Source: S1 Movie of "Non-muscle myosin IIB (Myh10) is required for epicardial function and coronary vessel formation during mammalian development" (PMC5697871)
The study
The authors examine mouse embryos with mutations in Myh10, the gene for the heavy chain of non-muscle myosin IIB, and study how the heart develops, including its outer cell layer, the epicardium. One part tests how epicardial cells move in culture.

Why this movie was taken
It is the control (+/+, wild type) example of a scratch wound assay; a matching movie shows mutant cells. Epicardial cells were grown out from pieces of embryonic heart ventricle (about E11.5) on gelatin-coated plates. The day 3 cell layer was scratched with a P10 pipette tip to make a bare area, and one field was imaged every 10 min for 20 h at 37°C. Single panel, greyscale transmitted-light view (exact optics not stated), no fluorescent marker. Coloured numbered lines are added manual tracks (MTrackJ in ImageJ) of ten cells chosen at the wound edge; the colours only tell cells apart. No clock or scale bar is visible in the frames supplied.

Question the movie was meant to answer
What do control epicardial cells at the edge of a scratch do over 20 h, and if they move, how fast and how directly?

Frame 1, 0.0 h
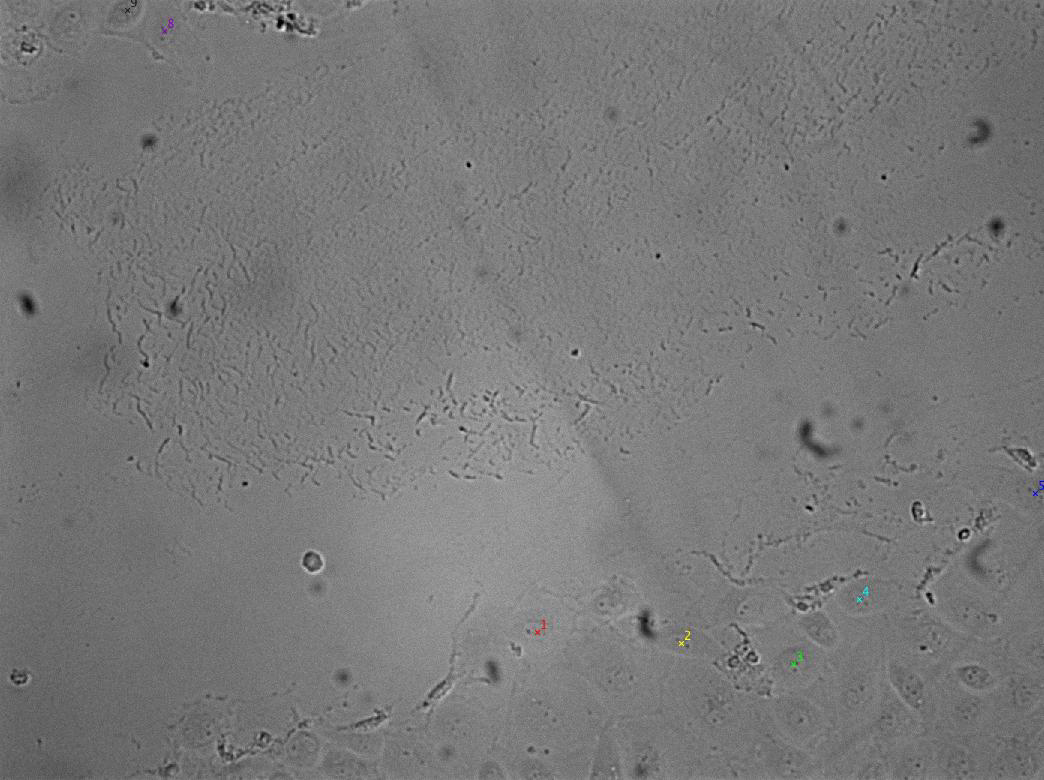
Epicardial cells form the heart's outer mesothelium, a thin epithelial sheet, and in the embryo some of them leave it to enter the heart wall. Grown out from ventricle on gelatin, they spread as a flat layer held together by cell-cell junctions and gripping the substrate through integrin adhesions. Scratching removes neighbours and so frees one side of the edge cells. In other epithelia, such cells polarize: Rac- and Arp2/3-driven actin pushes a lamellipodium into the gap, while non-muscle myosin II contracts the cell body, retracts the rear and transmits tension between neighbours. These wild-type cells have intact Myh10, so they set the baseline speed and directness for judging loss of myosin IIB.

At this first time point the wound is open and essentially cell-free. On one side lies a near-continuous sheet of broad, thin cells with oval nuclei and visible nucleoli; only a few cells are visible at the opposite corner. Most edge cells show no obvious broad protrusion, although such thin lamellae have little contrast here. The scratch has left dark, granular fragments along the torn edge, and a dark spindle there with a long strand into the gap is more likely a torn cell remnant than a spreading cell. Short dark strands on the bare surface are probably torn matrix or cell remnants, which migrating cells may have to cross. The tracks are still single points, so no movement can be judged yet.

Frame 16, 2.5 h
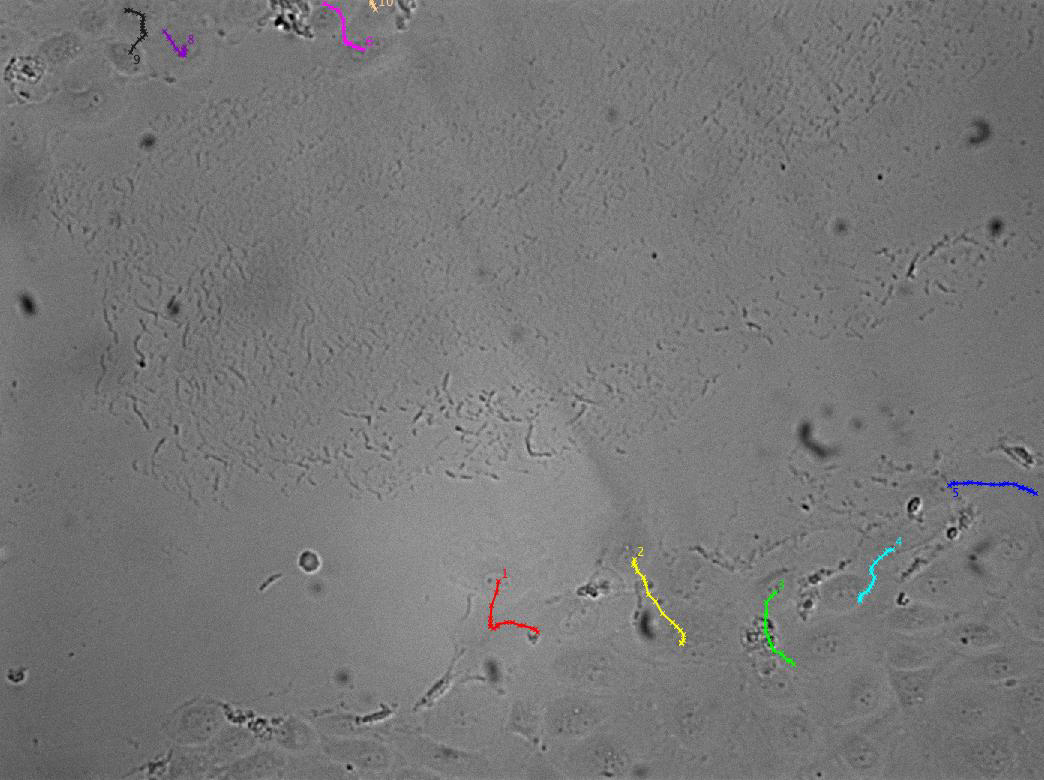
Edge cells on both sides have polarized and started migrating, mostly into the wound, while most of the gap stays bare. Several start slowly: cells 2 and 5 barely move in the first half hour, then advance steadily, probably while Rac-driven protrusion and new integrin adhesions become established on the freed side. By 2.5 h cell 2 has gone nearly three nuclear lengths on a nearly straight path; cell 5 is similarly fast and direct but runs largely along the edge. Cell 1 first slides sideways, then turns sharply into the gap at about 2 h, so its persistence is lower. Cell 8, on the opposite side, moves early and then nearly stalls.

Not every edge cell survives or spreads. One between cells 1 and 2, flat with a visible nucleus at first, pulls in from about 0.5 h, is compact and ragged by 1.2 h and shrinks by about 2 h to a small granular clump trailing thin strands. No daughters appear, so death after scratch damage is likelier than mitosis. Nuclei behind the leaders also shift, suggesting sheet movement, with junctions probably coupling cells and myosin II transmitting tension; neither is seen directly. The dark spindle at the edge stays put and never spreads, as expected of a dead remnant.

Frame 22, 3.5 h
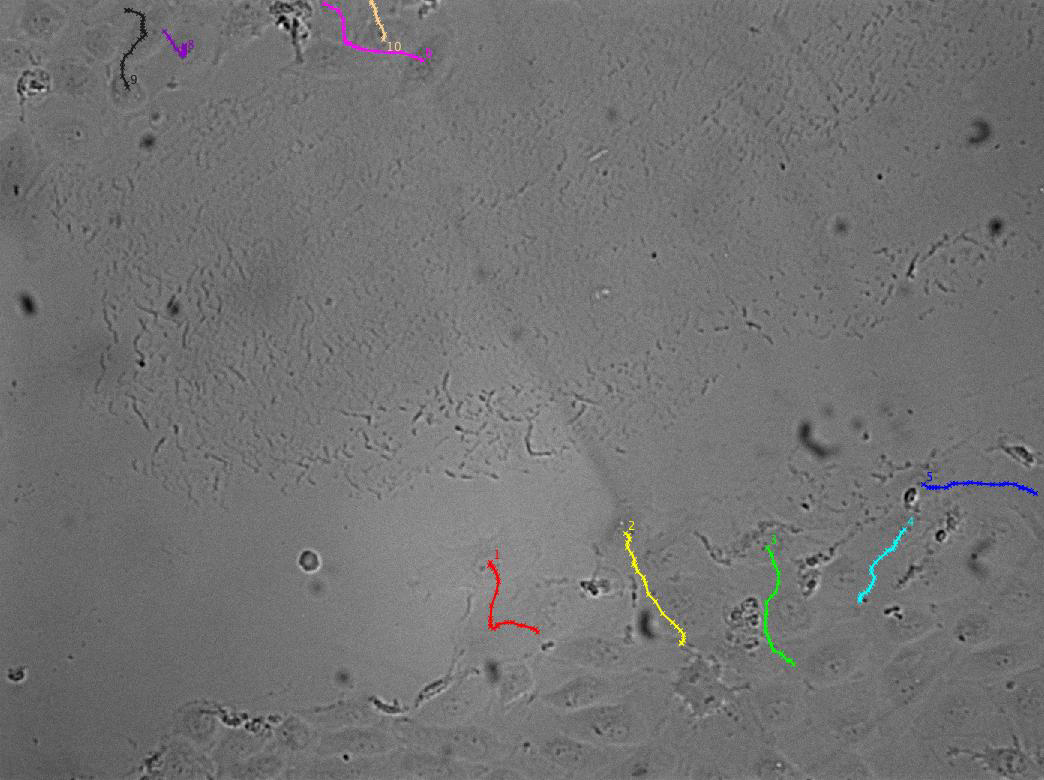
The edge cells keep crawling into the bare area without a common speed or heading, so each is probably steered by its own lamellipodium and neighbours. Cell 3 moves fast and nearly straight into the gap, toward matrix-like strands that look more bunched ahead of it, perhaps under its traction. Cell 6 covers the most ground but runs largely along its edge. Cells 9 and 10 advance steadily, cells 1, 2, 4 and 5 more slowly, and cell 8 stays stalled. More cells follow on the far side, as expected if followers join the advance.

Between 3.2 and 3.4 h, a flat cell behind cell 2 starts pulling in its margin, and by 3.5 h it is compact and spiky; a second cell deeper in the sheet looks similar. The spikes are probably retraction fibres left on the substrate as actomyosin tightens the cortex. Early mitotic rounding is likely, but apoptotic shrinkage is possible; two daughters or lasting blebs would decide.

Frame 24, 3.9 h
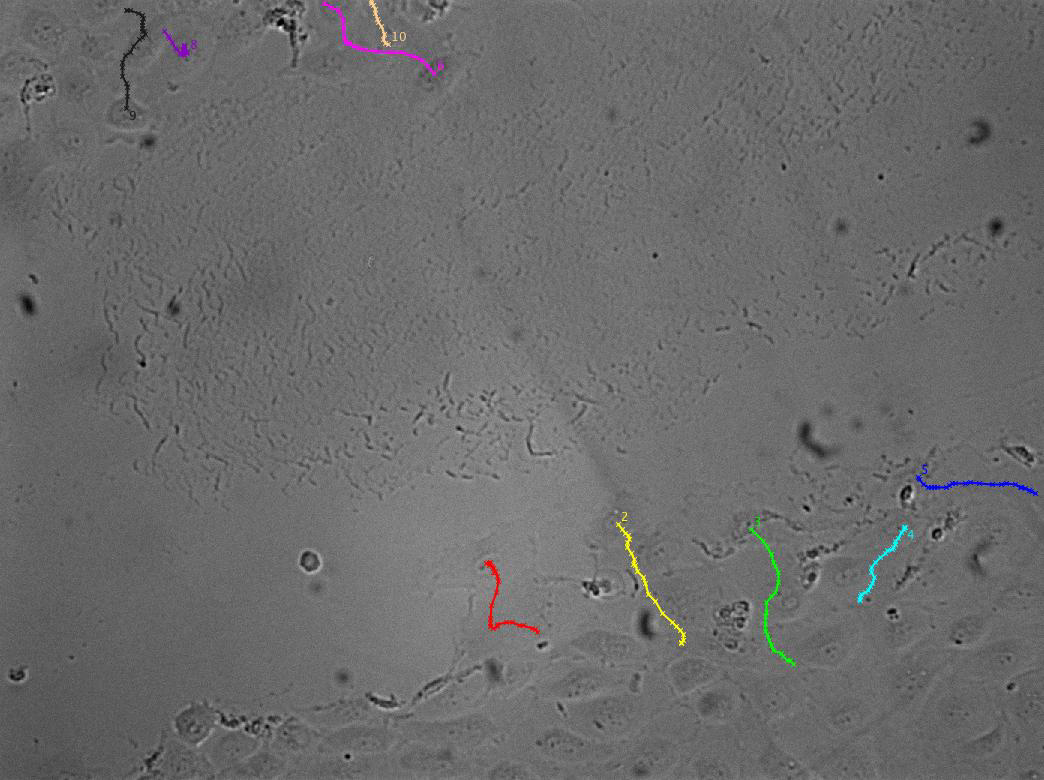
The compact, spiky cell behind cell 2 was in mitosis: it gives rise to two round daughters by 3.7 h, and by 3.9 h one has flattened into a broad cell while the other is still more compact. This makes apoptosis very unlikely, and with daughters appearing within about 10 min, the spiky stage was probably late mitosis rather than early rounding. Cytokinesis relies on a non-muscle myosin II ring, and integrin adhesions probably rebuild as the daughters respread. The second spiky cell, at the edge of view, has also lost that shape, probably by dividing too. A cell at the margin of the sheet now looks rounder and may be next. Division thus adds cells behind the front, but migration still drives the advance.

Cells 3 and 9 move fastest, with cell 3 veering as it reaches the bunched strands. Cells 5 and 6 turn from along the edge toward the gap; cells 1 and 8 hardly move.

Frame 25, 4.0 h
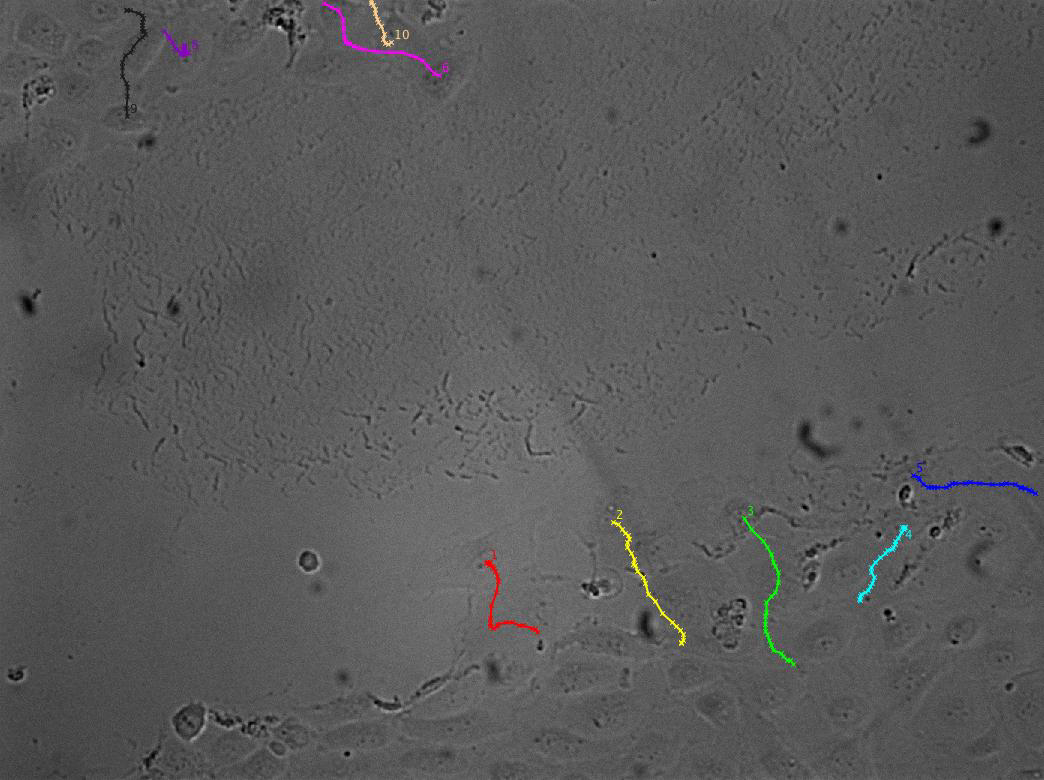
The rounded cell at the sheet margin, flagged as the next possible division, has pulled in further. It is now smaller, denser and sharply rimmed, as expected if its adhesions are being taken down and cortical actomyosin is stiffening for mitosis. Detachment or early death remains possible until daughters appear. Behind cell 2, the two daughters keep respreading: the broader one's outline has softened and the more compact one looks flatter, consistent with rebuilt adhesions and a return to the sheet within roughly 20 min of separating. A flat cell between the start points of cells 1 and 2 has just begun to bead along its free margin, a first sign that it too may be pulling in.

At the front, little changes in 10 min. Cell 3 again takes the longest step, past the bunched strands without stalling, so they deflect it rather than block it. Cells 2, 5, 6 and 9 make smaller advances, while cells 1, 4, 8 and 10 scarcely move. Strands near the collapsed cell's remnant, beside cell 2, have swung to new angles, perhaps tugged by a thin lamella, though medium drift could also do this.

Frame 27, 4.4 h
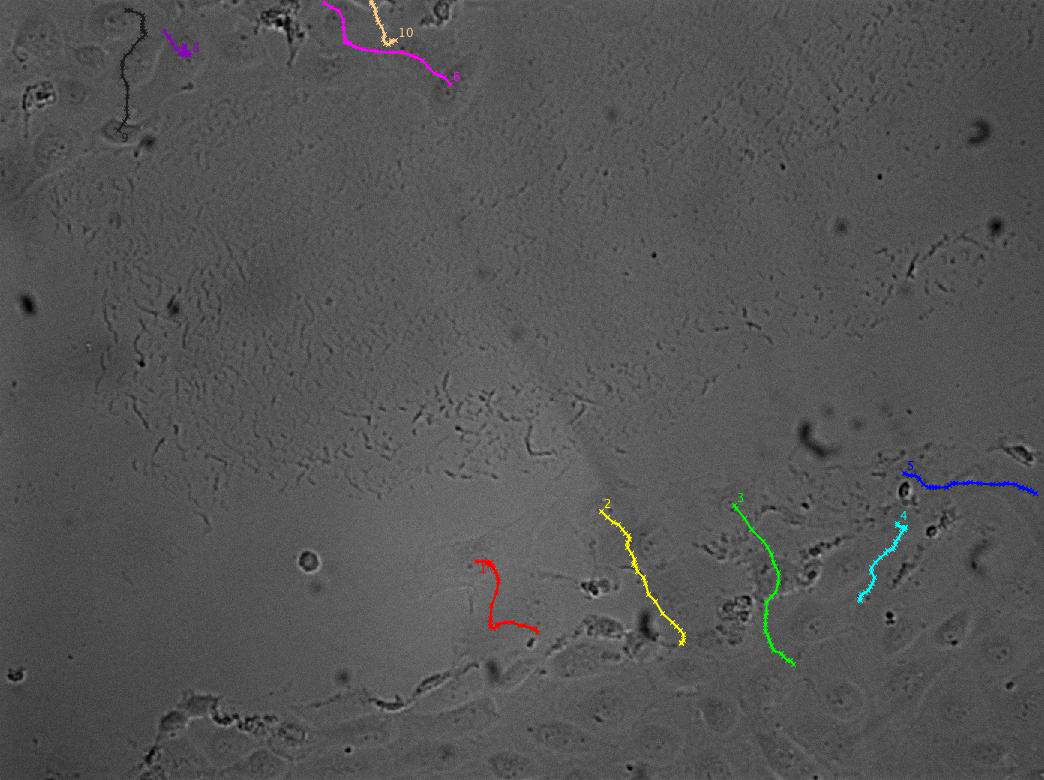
The rounded cell at the sheet margin has divided, so mitosis rather than detachment or death explains its rounding. Two small, round daughters lie side by side at 4.2 h, and by 4.4 h they have flattened into irregular patches, still touching and not yet as thin as their neighbours. Respreading again begins within about 10 min, probably as cortical tension falls and integrin adhesions reform.

Another edge cell, between the start points of cells 1 and 2, follows the same course. Its margin beads at 4.0 h, it pulls in to a ragged outline by 4.2 h, leaving thin strands that are probably retraction fibres, and by 4.4 h there are two dense bodies joined at a narrow, bright contact. This is probably a second division, although one body lies partly against a dark speck and is poorly resolved, so rear retraction of a single cell is not excluded.

Cells 2, 5, 6 and 9 keep advancing by a fraction of a nuclear length. Cell 3 slows after 4.2 h, and cell 1 resumes but turns sideways along the edge, lowering its directness. Cells 4, 8 and 10 hardly move.

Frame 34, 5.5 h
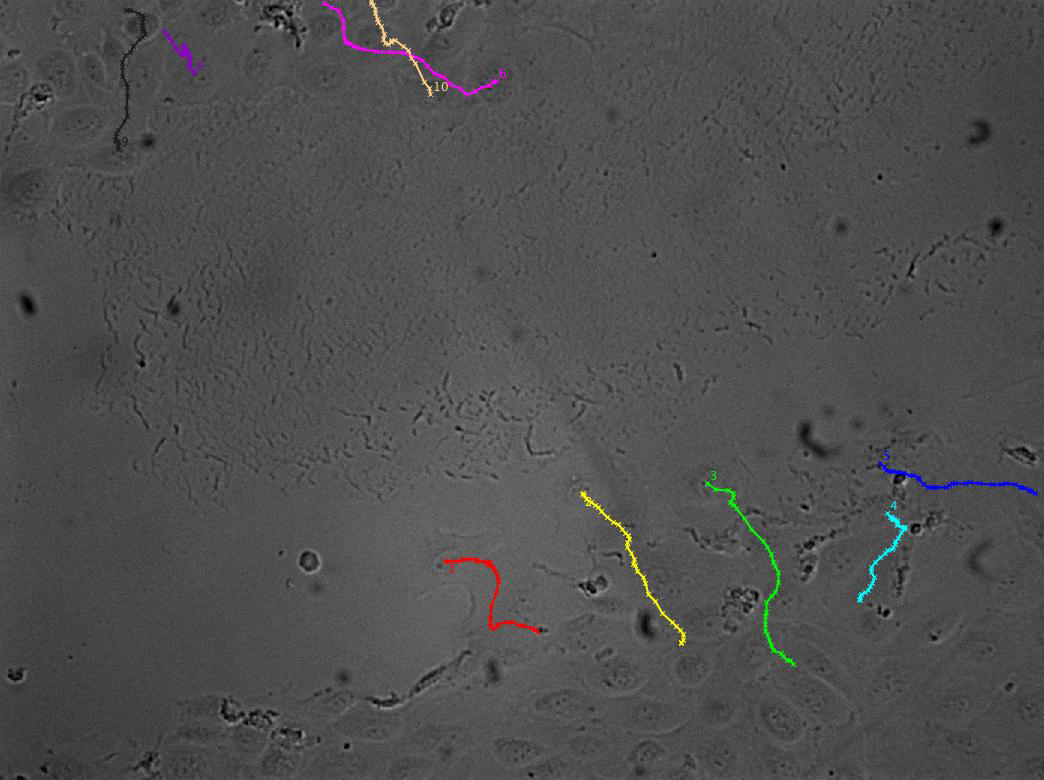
The leader cells keep migrating, but at different speeds and with frequent turns, so the front still behaves as loosely coordinated individuals. Cell 10, nearly stalled before, now runs fastest, covering nearly two nuclear lengths toward the gap and crossing the path cell 6 had taken. By about 5.0 h cell 6 has swung sideways and slightly back from the gap; contact with cell 10 coming up behind may have redirected its lamellipodium, though no contact is resolved. Cell 3 dawdles until about 5.2 h, then turns sideways. Cell 1 drifts along its edge, cells 2, 4 and 5 advance slowly, and cell 9 slows to less than a nuclear length in the hour.

Followers contribute too: a cell behind cell 3's start stretches into a spindle, and more cells spread into the wound near cell 9, consistent with tension through junctions.

Of the two dense bodies at the edge near cell 2, one flattens from 4.5 h into a thin patch, as a respreading daughter would; the other fades against the sheet. Behind cell 9, another flat cell pulls in to an angular shape by 5.2 h, is ragged at 5.4 h, and by 5.5 h compact bodies lie in its place, a probable further division.

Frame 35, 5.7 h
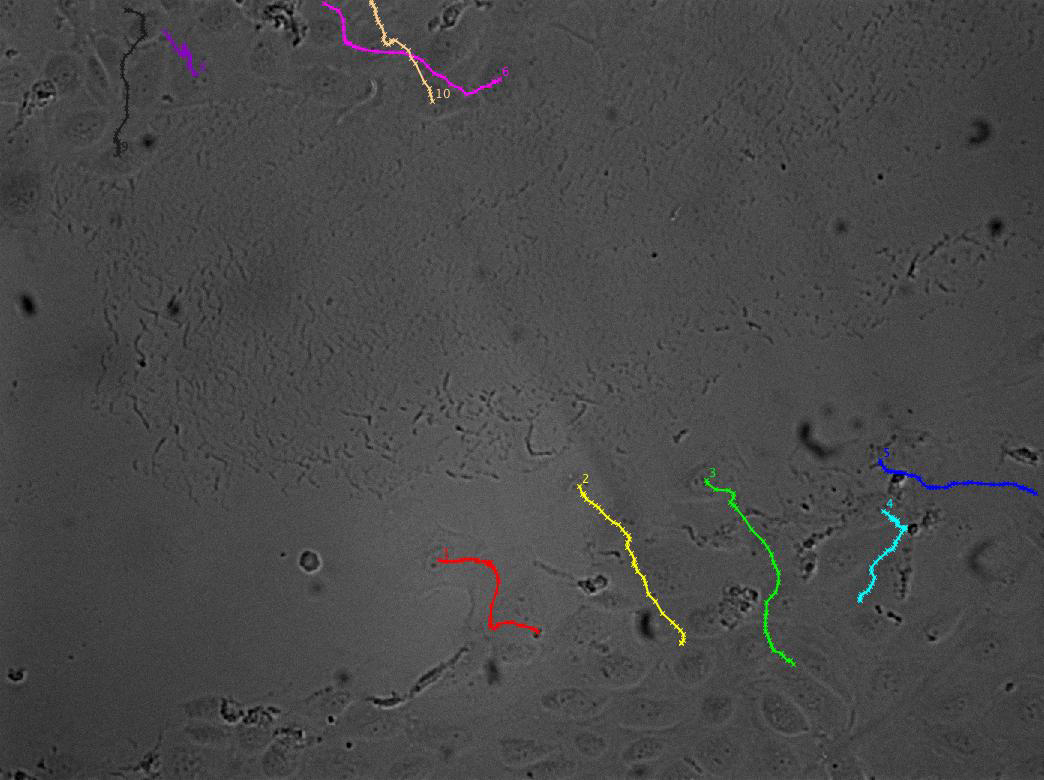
The edge cells keep creeping forward in short steps, each on its own course. Cells 1, 2, 9 and 10 move furthest, though only a fraction of a nuclear length in 10 min. Cell 10 keeps heading into the gap but has slowed from its earlier run, and cell 9 still creeps. Cell 1 still slides along its edge. Cells 3 and 8 barely move, and cells 4, 5 and 6 move only slightly.

The bare surface ahead has not changed: the dark strands between cells 2 and 3 and the far front hold their positions, so there is no sign that the cells are pulling this material toward them. A dark particle that lies in different places at 5.5 and 5.7 h was absent at 5.4 h, so it is most simply floating debris and says nothing about traction.

Behind cell 9, the compact bodies where a cell had pulled in are paler and flatter, consistent with daughters respreading after a division.

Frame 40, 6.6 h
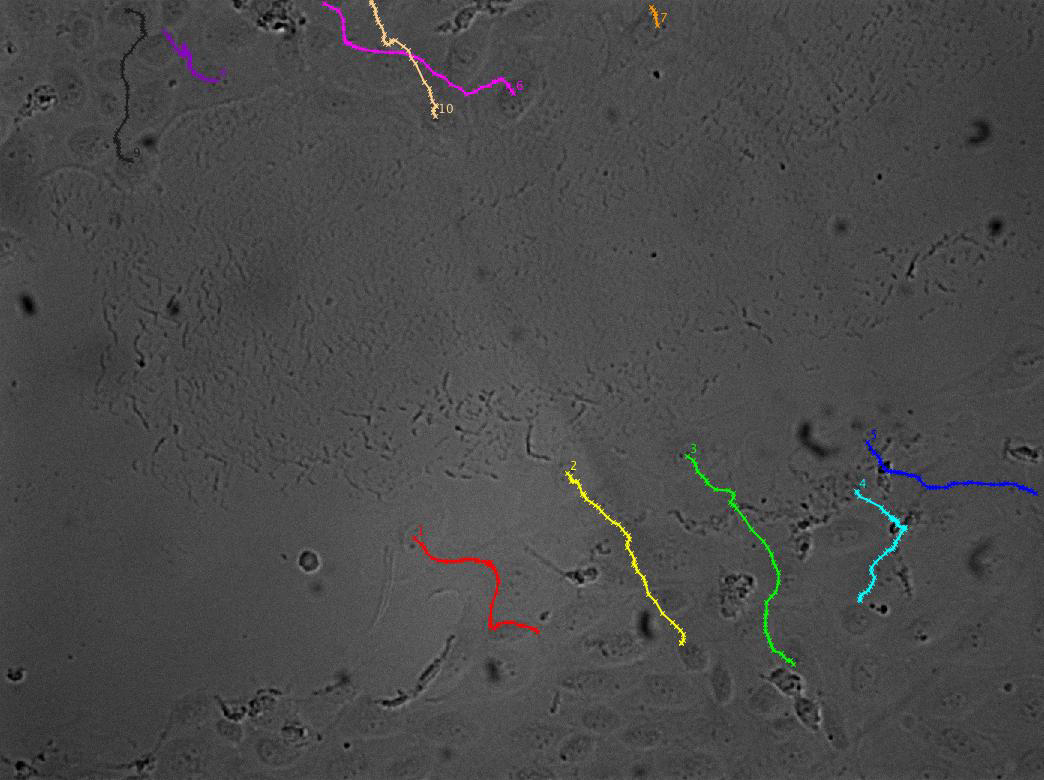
The cells at the edge have turned back toward the gap and advance more evenly. Cells 1, 3 and 4 each gain nearly a nuclear length or slightly more; cells 2 and 5 make shorter steps. Cell 1 abandons its slide along the edge, and long-stalled cell 8 resumes, mostly sideways. Cell 6 turns back into the gap, so its earlier swing was temporary, while cells 9 and 10 slow. Cell 7 enters view from the far side. A broad, curved margin now runs in front of cells 8 and 9, probably lamellipodia kept extended by Rac-driven actin assembly, with myosin II pulling the bodies behind. Beside cell 1, another curved margin borders a small bay that is still bare.

Behind cell 3's start, two neighbouring cells divide in quick succession. The first contains a dark bar, probably its chromosome plate, at 6.1 h, is compact and spiky at 6.2 h, and has split into two unequal patches by 6.4 h. The second shows a similar bar at 6.4 h and is two dense, separate daughters by 6.6 h. Proliferation thus continues behind the front while migration drives the advance.

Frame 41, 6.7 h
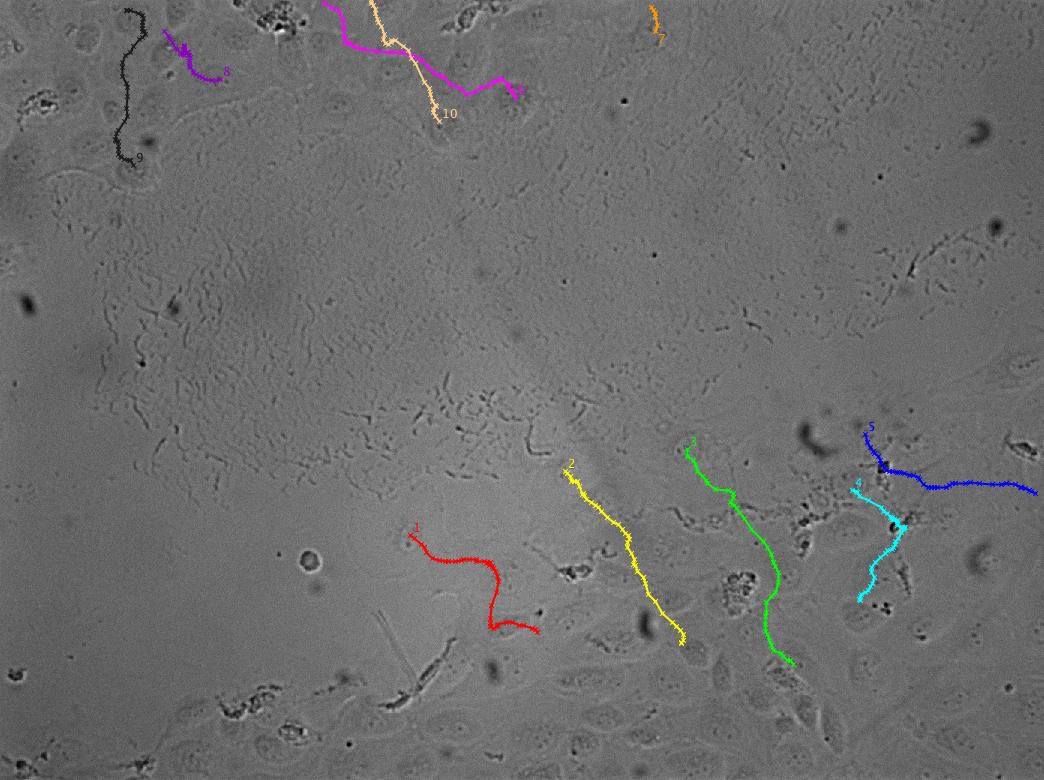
The later of the two divisions behind cell 3's start is finishing: its two daughters, dense and rounded at 6.6 h, are flatter by 6.7 h. One now looks like an oval cell and the other is a thinner, still textured patch. This repeats the earlier divisions, in which respreading began within about 10 min, probably as cortical actomyosin tension falls and integrin adhesions rebuild.

The leaders only creep, each gaining about a quarter of a nuclear length or less. Cell 5 takes the longest step, turning more directly into the gap; cells 1, 2, 3 and 4 continue that way, as do 7, 9 and 10 from the far side, while cell 8 barely moves.

The broad margins near cells 8 and 9 persist, supporting sustained lamellae, and so does the curved margin around the small bare bay beside cell 1. A long double line near cell 1 has jumped to a quite different angle and place in 10 min, so it is a loose fibre rather than a cell edge.

